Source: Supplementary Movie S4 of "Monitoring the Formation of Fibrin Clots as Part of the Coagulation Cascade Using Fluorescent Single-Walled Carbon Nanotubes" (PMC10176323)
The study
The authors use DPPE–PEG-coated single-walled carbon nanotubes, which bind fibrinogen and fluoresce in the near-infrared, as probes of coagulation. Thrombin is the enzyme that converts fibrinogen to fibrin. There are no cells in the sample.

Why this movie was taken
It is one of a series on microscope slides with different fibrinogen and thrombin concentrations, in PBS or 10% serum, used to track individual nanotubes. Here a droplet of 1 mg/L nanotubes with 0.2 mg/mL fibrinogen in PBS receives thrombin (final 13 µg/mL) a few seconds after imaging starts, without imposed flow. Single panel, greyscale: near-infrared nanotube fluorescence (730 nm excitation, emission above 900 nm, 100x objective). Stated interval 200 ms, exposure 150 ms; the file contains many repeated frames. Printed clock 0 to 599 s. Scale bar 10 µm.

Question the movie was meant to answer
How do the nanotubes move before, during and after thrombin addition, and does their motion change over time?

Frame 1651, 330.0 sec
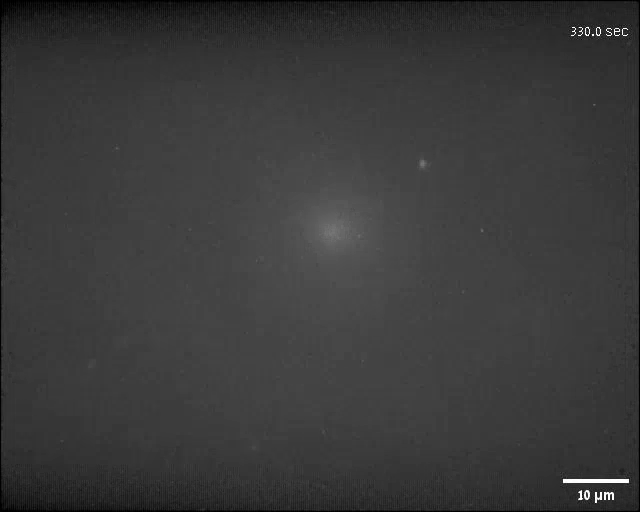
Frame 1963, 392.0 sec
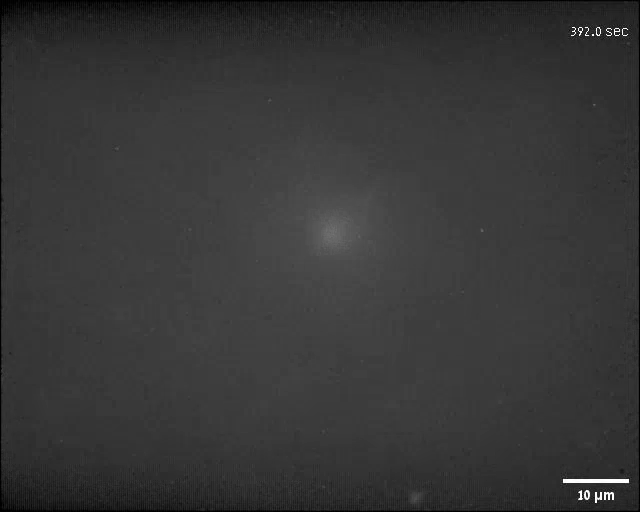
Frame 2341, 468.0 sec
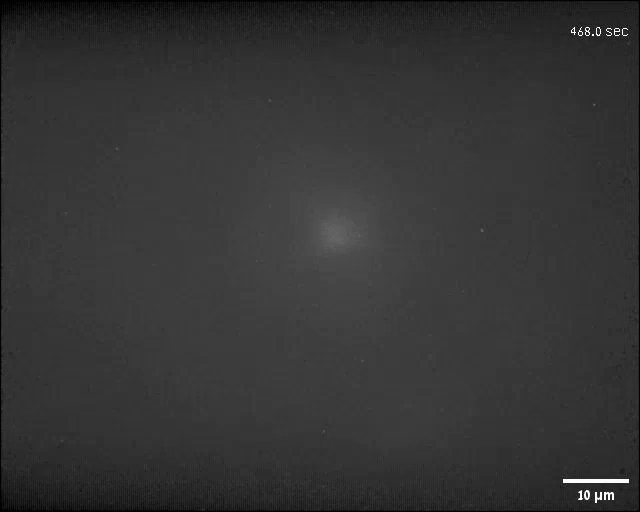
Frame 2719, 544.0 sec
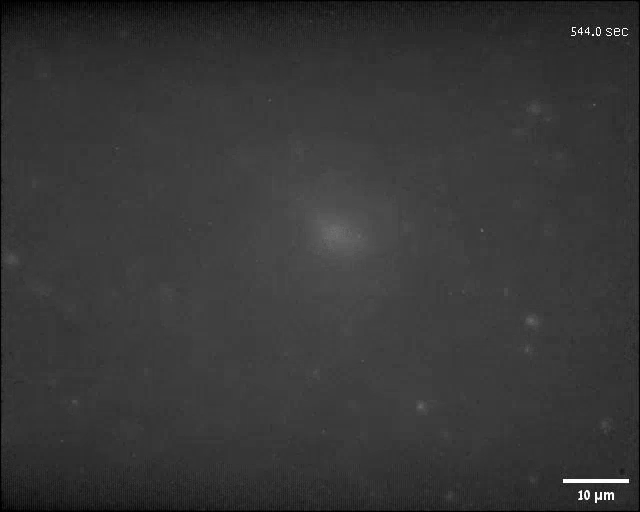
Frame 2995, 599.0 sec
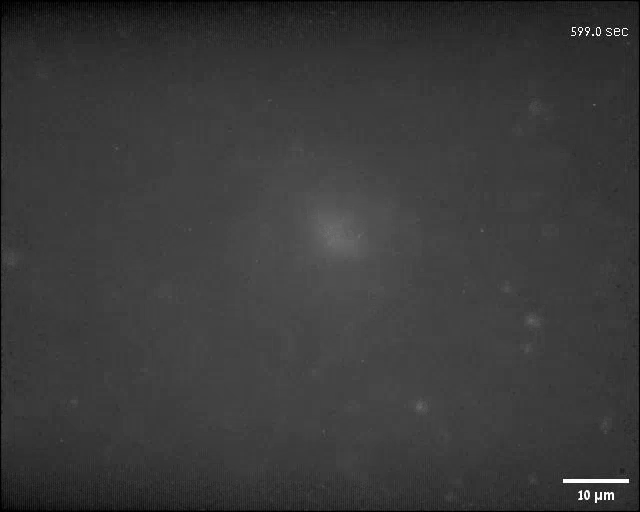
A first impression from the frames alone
A layer of already immobilised nanotubes comes into focus late, beside liquid that still looked mobile. Seen: until 530 s the plane is almost empty. Between about 534 and 540 s faint discs sharpen in place into spots, and about seventeen then hold position to roughly 0.1 µm until 599 s, softening and sharpening together. Inference: the focus moved onto a fixed layer, so arrest is stratified in depth and may have happened minutes earlier. Fibrin anchored to the slide, or nanotubes stuck to glass through their fibrinogen coat, could both do this. The absence of any rattling suggests attachment rather than a loose cage. A viewer who reads the movie as a time course could mistake the focus change for late gelation.

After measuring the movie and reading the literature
A focus jump reveals already stuck nanotubes
About nine minutes into one clotting movie the focus moved onto nanotubes that were already stuck, so the sudden late "freezing" is a change of viewing depth; what holds them, fibrin or bare glass, was not tested.

What this cannot show comes first: there is no depth scan, no thrombin-free droplet and no fibrin label, so the cause of the arrest is untested. Everything below concerns one event in one movie.

Read as a time course, the movie ends with sudden arrest: an almost empty plane, then some twenty motionless spots. The pixels say the viewing depth changed. None of 25 windows from 40 to 540 s contains a fixed spot. Then all 12 of the brightest spots appear within about a second at fixed places as broad discs and sharpen. From 2691 to 2706 their peaks nearly double while summed light rises 6-40%, 8% for the brightest. Later they brighten and dim together (r 0.55), though fitted widths agree less well. That is focus moving onto objects already there. When they stuck cannot be dated.

Of the 12, 11 hold to 0.03-0.08 um per axis; one is looser. The first reader took stillness as attachment rather than caging. It does not decide: the paper's fibrin-held nanotubes wander only about 0.1 um (Fig. 4c). In the movie with ten times more fibrinogen 4 of 12 are loose, which leans the reader's way but is too few.

One event was missed. A nanotube moved about 3 um between 559 and 563 s, was lost for seven seconds, then was found where it had stopped in 20 of the last 29 frames. A second nanotube at the same point is possible; docking is simpler. It is the only gain, with no losses among about 38. I infer mobile liquid beside a layer at the slide. Adsorption through the fibrinogen coat, a thin fibrin film, and gel at another depth all remain open. Against a purely fluid bulk, steps in the old plane had already shortened from 2.6 to 1.3 um, and only seven links describe the last minute before the jump.

None of five other movies opened shows such a jump; six were not opened. In the high-fibrinogen movie about a third of the spots come on together and a third separately, so it is only partial contrast.

The paper attributes slowing to clot and plots this condition to ten minutes in Fig. S5, with no mention of focus or glass in the text read. My step measure falls to 0.2 um at the jump, so the last minute should not be read as slowing. Their curve flattens earlier, and their conclusion does not rest on it.

Stuck nanotubes at a surface are ordinary. What remains new is a caution about one movie and a single docking event.

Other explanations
1) Real late gelation in the imaged plane: below 3%. 12 of 12 spots sharpen in place and none slides in and stops at 534-540 s. The S5 contrast is weaker than I first wrote: about 4 of 12 spots there also come on together at 27-28 s, just after thrombin; about 4 come on separately at 33-44 s and the rest gradually.
2) Bulk fibrin gel at another depth: about 28%. For: fibrin-held tubes in Fig. 4c wander only about 0.1 um, and earlier slowing. Tight jitter does not decide it: 1 of 12 spots is loose here (MSD above 0.05) against 4 of 12 in S5, which leans toward the first reader's attachment idea but is too few to tell. Against: one freely travelling nanotube in the same plane.
3) Fibrin film at the air surface: about 8%. Known (PMC6063501), but an inverted 100x TIRF objective views the slide side.
4) Hot pixels, dust or compression: below 2%; the spots defocus and one blinks. Compression makes single-frame amplitudes soft.
5) Splice or stage move: below 2%; no lateral shift, continuous background (59.5-60), a blurred stage in between.

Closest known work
Nearest: PMC10176323 (opened), the source. Same movie and the same arrest of nanotubes after thrombin; it does not report the focus change or the docking. Left as new: the last minute of this one movie samples another plane, and one docking event.
PMC11492180 (opened, passages): review by the same group; repeats the result; no focus or glass caveat in the passages read.
PMC5707610 (opened, passages): non-specific binding of F108-coated, not phospholipid-PEG-coated, nanotubes to glass slides; the same kind of event, without fibrinogen.
PMC6063501 (opened, passages): fibrin film at the air-liquid interface of clots; an interfacial fibrin layer is known, but at air.
PMC9706665 (not opened, abstract opening only): nanotubes follow hydrogel gelation.
Searches did not turn up this focus effect; search is limited to titles and abstracts.

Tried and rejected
Finding the blurred layer before 534 s: a first correlation (z 7-14) was inflated by a shared background; with separate backgrounds r is 0.02-0.13, too weak to date the layer. Central bright spot as focus gauge: it changes shape slowly, not specifically at the jump. Jitter to tell glass from gel: S4 and S5 overlap, 1 of 12 against 4 of 12 loose. Counting late movers from a temporal median: mostly flicker of fixed spots; away from them 0.5 per frame, against 0.7 before the jump. Continuing arrest: 1 gain in about a minute, so no rate. S5 as a clean example of one-by-one arrest: only partly, since about a third of its spots come on together.

